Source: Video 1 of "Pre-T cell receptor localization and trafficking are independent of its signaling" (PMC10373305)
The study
The authors express complete T cell receptor complexes, either the αβTCR or the pre-T cell receptor (preTCR), in non-immune human HEK293T cells and compare how they move through the cell.

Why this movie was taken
It is the αβTCR example of the RUSH assay; a companion movie uses the preTCR. The TCRβ chain carries a streptavidin-binding peptide and GFP on its extracellular end, and a streptavidin-KDEL hook holds it in the ER. Biotin, added at 0 min, is meant to undo this hold. AF647-labelled anti-GFP nanobody, added to the medium after the first frame, cannot enter cells unless bound to receptor. Nanobody binding also alters GFP brightness, so green is not a simple measure of receptor amount. Live spinning-disk confocal; panels left to right: TCRβ-GFP (green in overlay), mCherry-CaaX plasma membrane marker (blue), nanobody (red), overlay. One frame every 2 min, printed clock -10 to 90 min. Scale bar 10 µm.

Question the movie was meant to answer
How do the receptor and nanobody signals change, if at all, after biotin, when, and where in the cells?

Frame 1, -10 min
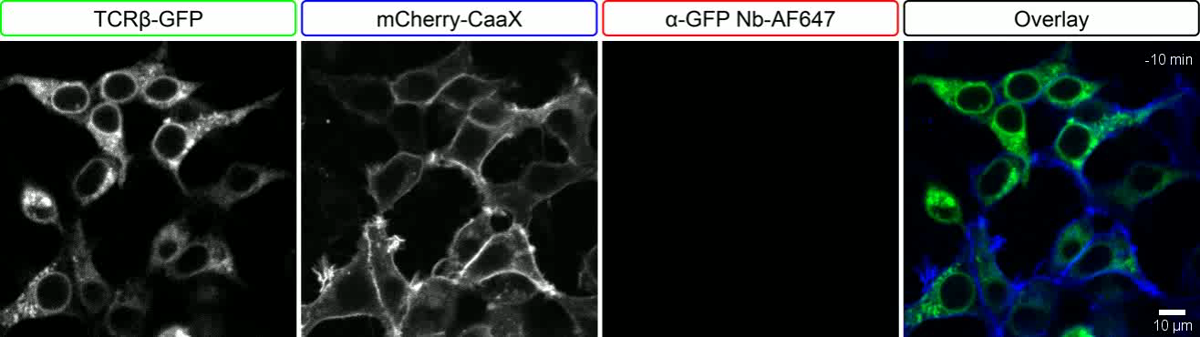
These HEK293T cells have been given the parts of a complete αβTCR, which T cells normally build in the ER from TCRα, TCRβ and the CD3 and ζ chains. In T cells, an assembled receptor leaves the ER, crosses the Golgi to the plasma membrane, and is then repeatedly internalised and recycled. Here streptavidin-KDEL in the ER lumen grips the binding peptide on TCRβ. Biotin should compete for streptavidin and free the held receptors as a roughly synchronous wave. The GFP faces the ER lumen now but would face the medium at the surface, where nanobody could bind it and then report both arrival and any later uptake.

At -10 min the hook appears to be holding: TCRβ-GFP rings the nuclei, marking the nuclear envelope, and fills a mottled cytoplasmic network continuous with it, as expected for ER. It does not trace the cell borders outlined by mCherry-CaaX, so little receptor is evident at the surface, though a small leak could be missed. Brighter patches beside some nuclei are probably dense ER; without a Golgi marker, some early escape cannot be excluded. Receptor levels vary widely between cells. The empty nanobody channel is only a baseline, since nanobody has not yet been added.

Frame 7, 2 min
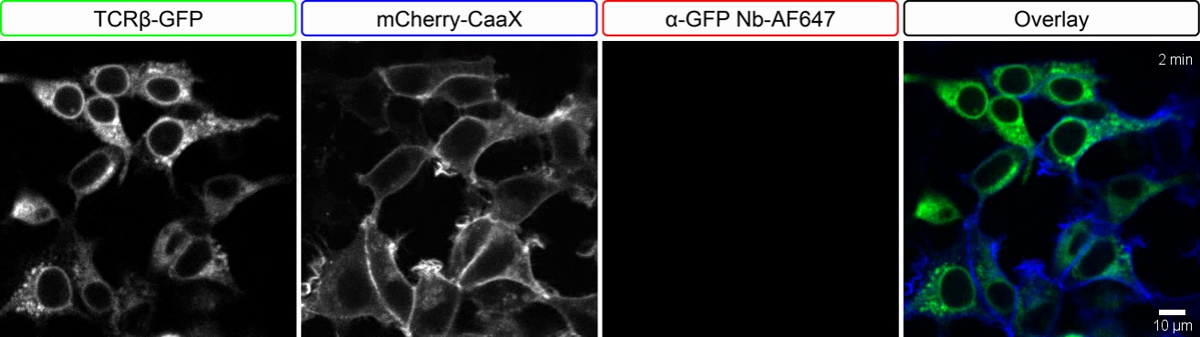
The hook still holds nearly all the visible receptor in the ER. Two minutes after biotin, TCRβ-GFP continues to mark the nuclear envelopes and cytoplasmic network without tracing the mCherry-CaaX borders. That is unsurprising: biotin must first enter the cells, and in other HEK293T RUSH experiments its uptake limits release, so that not all cells respond at once (PMC12708715). Freed receptors must then be sorted into ER exit sites and cross the Golgi.

No cell carries detectable nanobody, so no large surface pool is evident. This does not rule out a small leak: the nanobody channel is black even over the medium, so weak label could lie below the display floor, and in the companion preTCR movie faint outlines already mark cell borders at about the time biotin is added.

Some cells, notably one with a large nucleus, show bright TCRβ-GFP spots around the nucleus. These were already clear before 0 min, so biotin did not cause them; they may be dense ER, exit sites or leaked receptor. The plasma membrane meanwhile throws up and retracts ruffles, probably actin-driven and also under way before biotin.

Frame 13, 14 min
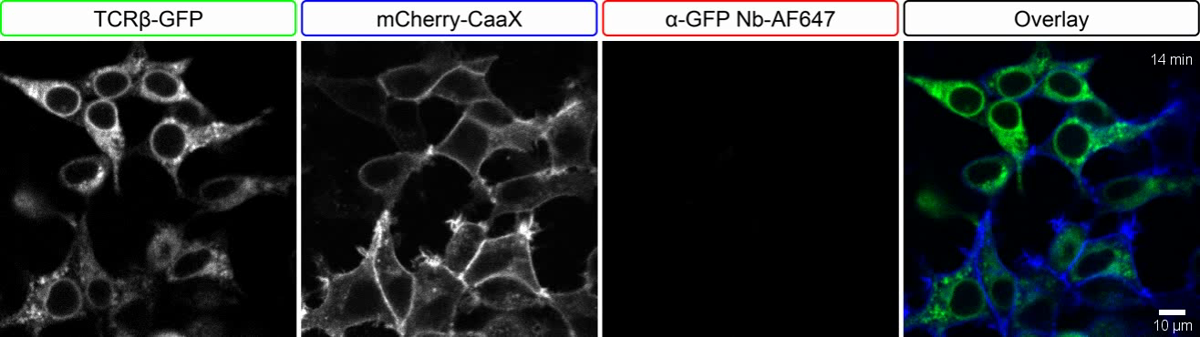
The receptor remains in the ER 14 minutes after biotin, and no net movement into the secretory pathway is yet detectable. TCRβ-GFP still rings the nuclei and fills the cytoplasmic network, and the brightest 1% of the field holds about 10% of the signal, the same share as before biotin, so receptor is not yet concentrating anywhere. Slow biotin entry, or the time needed to load ER exit sites, could explain the delay.

In the elongated cell near the centre, a long band beside the nucleus shortens from about 8 min into a compact patch with bright puncta at one end. The cell shortens and turns at the same time, and the share of its signal held in bright spots does not rise, so this is more likely its existing ER rearranging than freed receptor collecting.

In the large-nucleus cell, the earlier coarse spots become finer and less prominent, through cargo movement or a focus shift. The isolated cell's fading comes with blurring, so it probably left the focal plane rather than lost receptor.

No nanobody or TCRβ-GFP outline appears at the mCherry-CaaX borders, apart from a barely visible nanobody speck at the ruffled contact between central cells, so surface delivery has not detectably begun.

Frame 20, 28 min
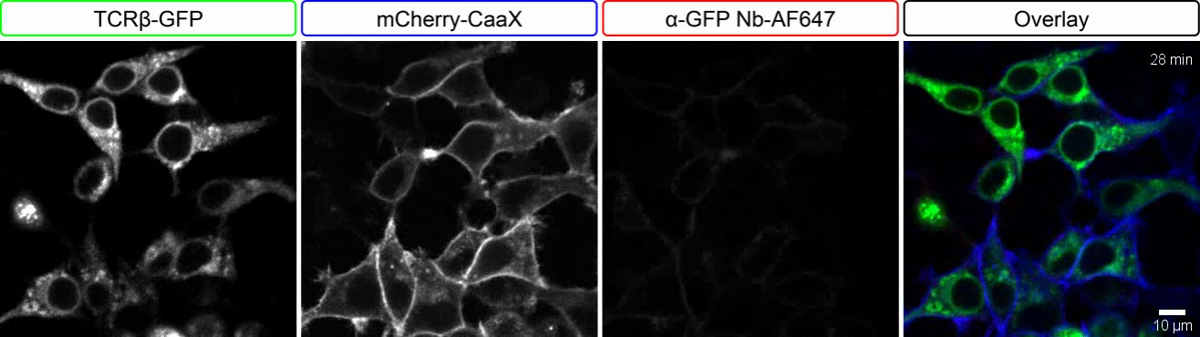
Receptor is beginning to gather beside the nucleus, and a little is now detectable at the plasma membrane, although the two need not be the same receptors. Several cells, including the lower pair and one in the upper group, show brighter juxtanuclear clumps by 28 min, consistent with cargo entering the Golgi, though unproven without a marker. Even so, TCRβ-GFP still rings nuclei and fills the ER, with no clear surface outline of its own.

Nanobody becomes barely detectable at cell edges by about 20–22 min and outlines many cells by 28 min. mCherry-CaaX borders of neighbours without visible TCRβ-GFP carry several-fold less label, and receptor cells with weak mCherry-CaaX are outlined as well as those with strong, so general sticking or bleed-through is not the main source. Whether these are the first released receptors is unclear. The medium itself rises above the display floor over 24–28 min, so part of the onset may reflect nanobody becoming visible, and the companion preTCR movie shows similar faint outlines already at 0 min. Receptor that leaked out before release would look the same.

Nanobody shows no distinct internal puncta, so uptake is not evident. The isolated cell sharpens again, packed with bright TCRβ-GFP spots, supporting the view that it had left focus; whether those spots are new cargo is unclear.

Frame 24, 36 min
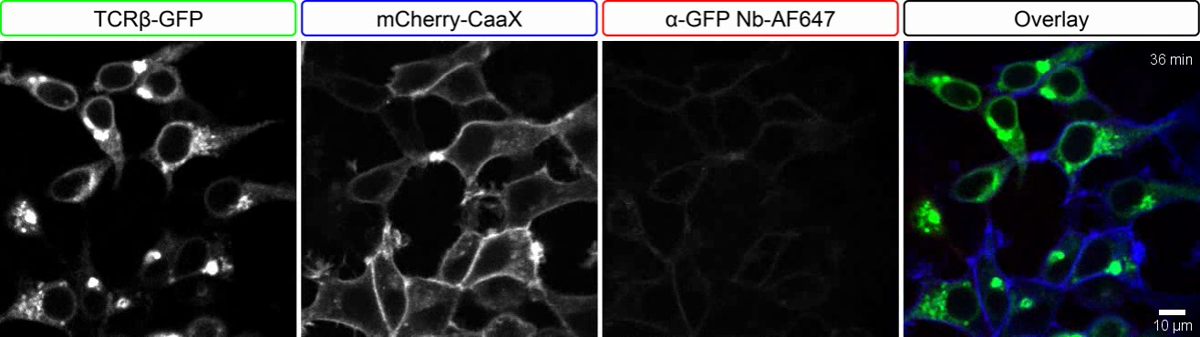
The main wave of receptor is leaving the ER and gathering beside the nucleus, probably in the Golgi. In the lower pair of neighbouring cells, TCRβ-GFP is mostly diffuse at 28 min, forms a small patch by 30 min and is packed into a bright compact body by 34 min, while the cytoplasmic network around it dims. Two smaller cells beside the large-nucleus cell do the same. The pair's total signal falls only about a fifth as this happens, so the existing pool is being redistributed rather than new receptor made. Several upper cells also form juxtanuclear clumps but keep clear nuclear-envelope rings, so their ER is not yet emptied.

Release is only loosely synchronous: the dim cell at the right edge gathers its patch mainly at 34–36 min, and the large-nucleus cell has a spread-out cluster of puncta, perhaps a more dispersed Golgi or exit sites. Uneven biotin uptake could contribute, as reported for HEK293T cells (PMC12708715).

Nanobody outlines have levelled off: above the medium, the border signal barely changes from 30 to 36 min. The receptors now filling the juxtanuclear bodies have therefore not reached the surface in detectable numbers, and the faint outlines, which preceded this wave, more probably mark a small pool already there.

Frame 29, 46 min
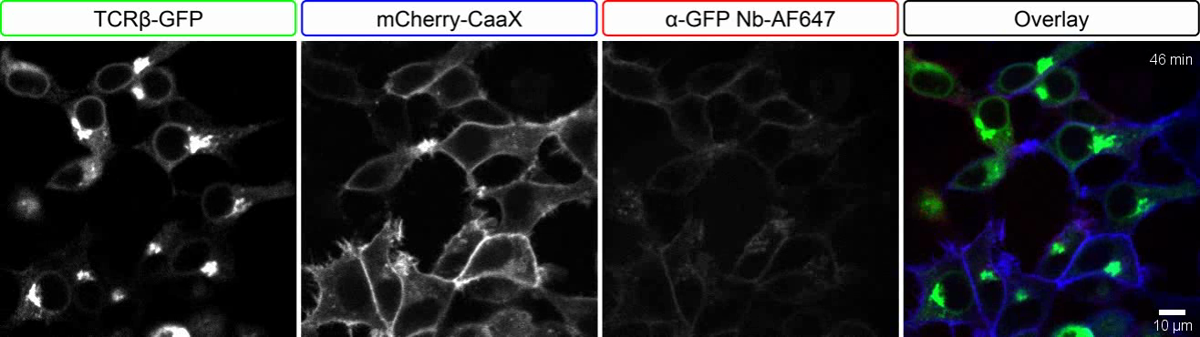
Receptor released by biotin now begins to reach the surface in quantity. After staying level to about 38 min, nanobody at mCherry-CaaX borders starts to climb at 40–42 min and roughly doubles above the medium by 46 min. The climb comes some 10 minutes after receptor packed beside the nucleus in the fastest cells, as expected if carriers are leaving the Golgi for the plasma membrane. At 44–46 min both cells of the lower pair carry textured label. Some coincides with mCherry-CaaX ruffles, but some lies inside the border near the TCRβ-GFP body, probably the first uptake.

Slower cells are meanwhile still filling the juxtanuclear compartment. In the large-nucleus cell, scattered TCRβ-GFP puncta give way to one dense patch against the nucleus, with only a few left outside it by 46 min. The upper cell drawn out into a long tail likewise concentrates its puncta while its nuclear-envelope ring dims. This favours the earlier puncta being exit sites or ER-to-Golgi carriers that converge, probably along microtubules, rather than a permanently dispersed Golgi. The elongated central cell hardly concentrates its receptor.

The compact bodies in the lower pair persist with ragged edges, so cargo is probably both arriving and leaving, although no carriers are resolved. The isolated cell's dimming again comes with blurring.

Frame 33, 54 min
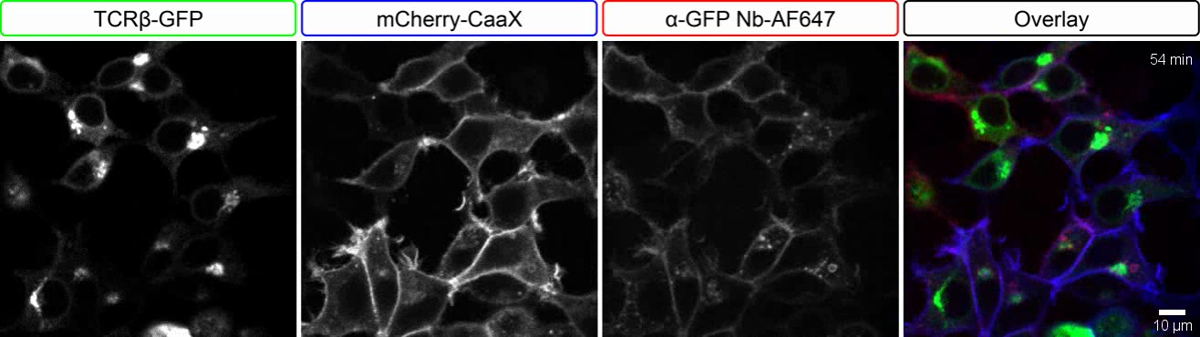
Receptors that have reached the surface are now being taken back in while others are still arriving. Nanobody outlines strengthen along many mCherry-CaaX borders, and the textured label in the lower pair resolves into distinct puncta inside those borders by 48–50 min. Because nanobody should enter only when bound to receptor, this points to endocytosis.

In the right cell of the pair, a ring about 2–3 µm across becomes marked by nanobody from 50 min. mCherry-CaaX already outlines a ring there at 46–48 min, so receptor is probably joining a large vesicle made of plasma-membrane-derived membrane, perhaps a macropinosome or enlarged endosome. The label sits on the rim rather than in the lumen, as expected for nanobody held by a membrane receptor rather than swallowed with fluid.

In the left cell, nanobody puncta collect beside the TCRβ-GFP body and partly overlap it, perhaps in pericentriolar recycling endosomes next to the Golgi; recycling itself is not shown. TCRβ-GFP bodies dim, most in this left cell, consistent with Golgi export, though focus or nanobody effects could contribute. Several upper cells keep bright juxtanuclear pools and nuclear-envelope rings, so delivery is incomplete. Puncta also appear in the tailed upper cell and the large-nucleus cell by 50–54 min, so uptake is already spreading.

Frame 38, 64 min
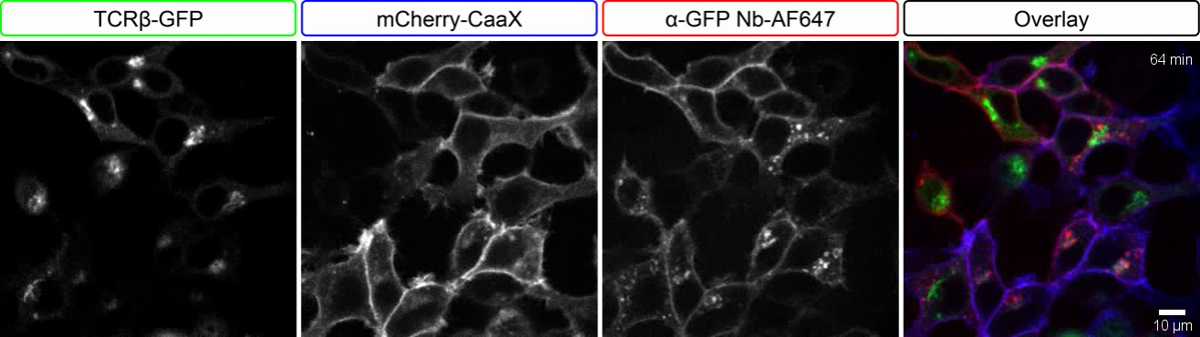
Surface delivery and uptake are now running together, and uptake has spread well beyond the lower pair. Nanobody outlines brighten steadily, including on upper-left cells with little mCherry-CaaX, which argues against bleed-through, while detectable nanobody puncta increase from about 140 to 230 across the field and level off from about 60 min.

The juxtanuclear pools are emptying at the same time. Displayed TCRβ-GFP across the field falls by about 40% in these 10 minutes. In the upper cell with the large juxtanuclear pool, TCRβ-GFP dims and breaks into separate pieces as the puncta beside it multiply through the cytoplasm; in the large-nucleus cell, the dense patch thins to a crescent along the nucleus. This is the pattern expected if Golgi export feeds the surface and endocytosis then returns labelled receptor. Steady bleaching is unlikely to be the main cause, since the same imaging cost only about 5% from -10 to 28 min, but spreading below the display floor, acidic quenching or nanobody effects could add to the loss.

In the right cell of the lower pair, the ringed vesicle stays distinct to 58 min, beside the TCRβ-GFP body, then is hard to follow among accumulating puncta. Overlap there may mean shared recycling endosomes or merely crowding near the Golgi.

The right-edge cell retains its TCRβ-GFP compartment with few nanobody puncta, so its cargo may be lagging. The isolated cell, refocused by 62 min, shows clearly the nanobody outline and puncta that were already faintly visible while it was blurred.

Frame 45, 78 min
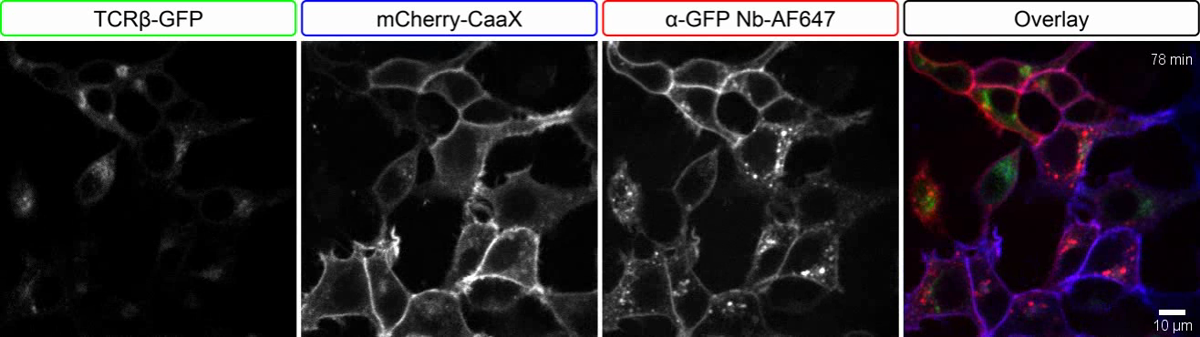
The balance of visible receptor is shifting from the juxtanuclear pool to the surface and endosomes. TCRβ-GFP bodies dim in most cells while nanobody outlines strengthen until about 70 min and then nearly level off, most clearly in the upper group, where TCRβ-GFP now faintly traces some borders. Continued Golgi export would explain both, although spreading below the display floor, quenching and nanobody effects make GFP loss a poor measure of export.

In the upper cell with the fragmented pool, nanobody puncta become brighter and larger and curve around the nucleus by 74–78 min, suggesting that endosomes accumulate cargo and perhaps fuse. Many contain little visible TCRβ-GFP. Acidic endosomes may quench GFP while sparing AF647, so this does not show that nanobody has separated from receptor.

The cell above the central gap becomes spindle-shaped as its TCRβ-GFP patch spreads into a diffuse, speckled pool. It acquires a nanobody outline but few puncta, as if uptake lags delivery; its mCherry-CaaX border also sharpens, so refocusing contributes. The right-edge cell still lags, with few nanobody puncta.

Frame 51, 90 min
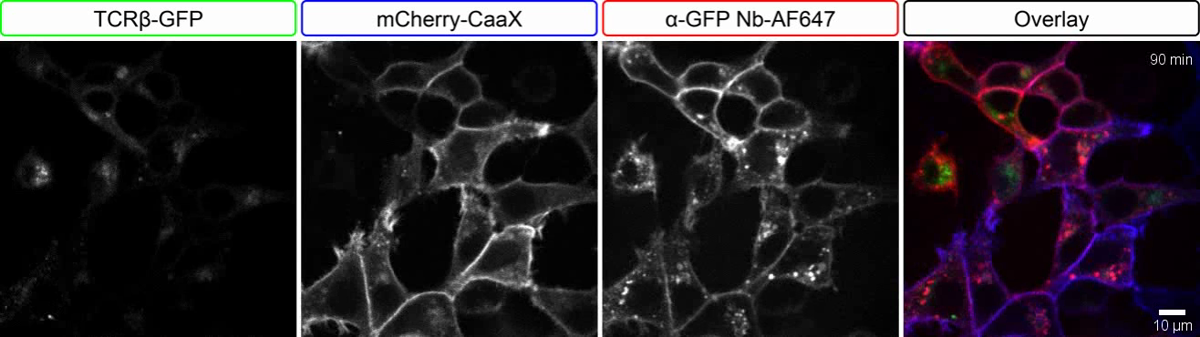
By 90 min most cells carry receptor at the surface and in endosomes together, and the laggards are catching up. The right-edge cell, which had few nanobody puncta at 78 min, gathers several around its nucleus from about 80–82 min as its TCRβ-GFP pool dims, so its uptake was probably delayed rather than absent. The spindle-shaped cell also shows some internal puncta, but its sharp outline is lost as it shifts and a neighbour's mCherry-CaaX-rich protrusion extends toward it, so focus may contribute.

Elsewhere, nanobody outlines change little after about 82 min and the number of puncta stays steady, perhaps because delivery and recycling are approaching balance with uptake; the amount of label alone cannot show those rates. The isolated cell's TCRβ-GFP clusters brighten as its nucleus comes into focus, so this is not clear evidence of new receptor.

Overall, the receptor went from ER to juxtanuclear compartment, surface and endosomes, asynchronously. Residual TCRβ-GFP pools in the upper group suggest incomplete export.

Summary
The streptavidin-KDEL hook kept αβTCR in the ER of these HEK293T cells. Biotin released it into the secretory pathway, and nanobody reported receptor exposed to the medium. From -10 to about 24 min, TCRβ-GFP stayed in nuclear envelopes and the ER network without concentrating. From about 28 min it gathered into compact juxtanuclear bodies, probably Golgi, while the ER signal dimmed. Cells were only loosely synchronous: the lower pair packed its receptor by 34 min, the large-nucleus cell by about 46 min.

Faint nanobody outlines appeared at about 20–28 min on receptor-bearing cells, then levelled off, so they probably include receptor already at the surface. From 40–42 min the border signal climbed steeply, about 10 minutes after the fastest cells packed their receptor. Internal puncta became distinct in the lower pair by 48–50 min, reached other cells by 50–54 min and the right-edge cell after about 80 min. Meanwhile juxtanuclear TCRβ-GFP dimmed. By 90 min most cells carried nanobody at the surface and in probable endosomes, consistent with delivery and endocytosis running together. Recycling was not shown.

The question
The movie answers clearly what changes and broadly where. After biotin, TCRβ-GFP moves from ER (-10 and 14 min) to a juxtanuclear compartment (36 and 46 min), then dims through 64 and 90 min. Nanobody is faint and level at 28–36 min, has doubled at borders by 46 min, and occupies both borders and internal puncta at 64 and 90 min.

It answers only partly on mechanism. Organelles other than the plasma membrane lack markers, and there is no biotin-free control. The earliest outlines should not be taken as release: the companion preTCR movie shows similar ones at 0 min, and this nanobody channel is clipped to black until about 20 min. Borders without visible TCRβ-GFP stay several-fold dimmer throughout, so the label does depend on receptor. TCRβ-GFP changed little before release and fell about fivefold afterwards while mCherry-CaaX fell about a tenth, so bleaching is unlikely to dominate; spreading, quenching, focus and nanobody effects still prevent GFP loss from measuring export. In the preTCR movie the border climb is similar and starts slightly earlier, but GFP falls only by half and gathers less; two fields cannot establish a difference.

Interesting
1. Uptake becomes visible within about 10 minutes of the steep rise in surface label, without T cells or any added TCR ligand. Resting Jurkat T cells also internalise TCRζ constitutively (PMC5913236), so general machinery may suffice, though nanobody might promote uptake. I am fairly confident of uptake, less so of its cause. Inhibiting dynamin, mutating the CD3γ dileucine motif, or labelling with a different monovalent probe would test this.

2. Many nanobody puncta show little TCRβ-GFP, especially at 78–90 min. Acidic quenching of GFP, low receptor number or nanobody separation could explain this; I cannot choose between them. One common anti-GFP nanobody brightens GFP (PMC7753935), but the type used here is not stated. Neutralising endosomes, using a pH-resistant receptor tag and adding Rab or LAMP1 markers would help.

3. Neighbouring cells differ in when receptor gathers and uptake appears. The dim lower pair leads, while some bright upper cells retain ER or juxtanuclear pools, perhaps because excess TCRβ lacks assembly partners. The dim right-edge cell also lags in uptake, so expression level alone is a weak explanation. Uneven biotin uptake, reported to limit release in HEK293T RUSH experiments (PMC12708715), could contribute. Single-cell measurements of every subunit, with ER-exit and Golgi markers, or a more permeable biotin ester, could test these.

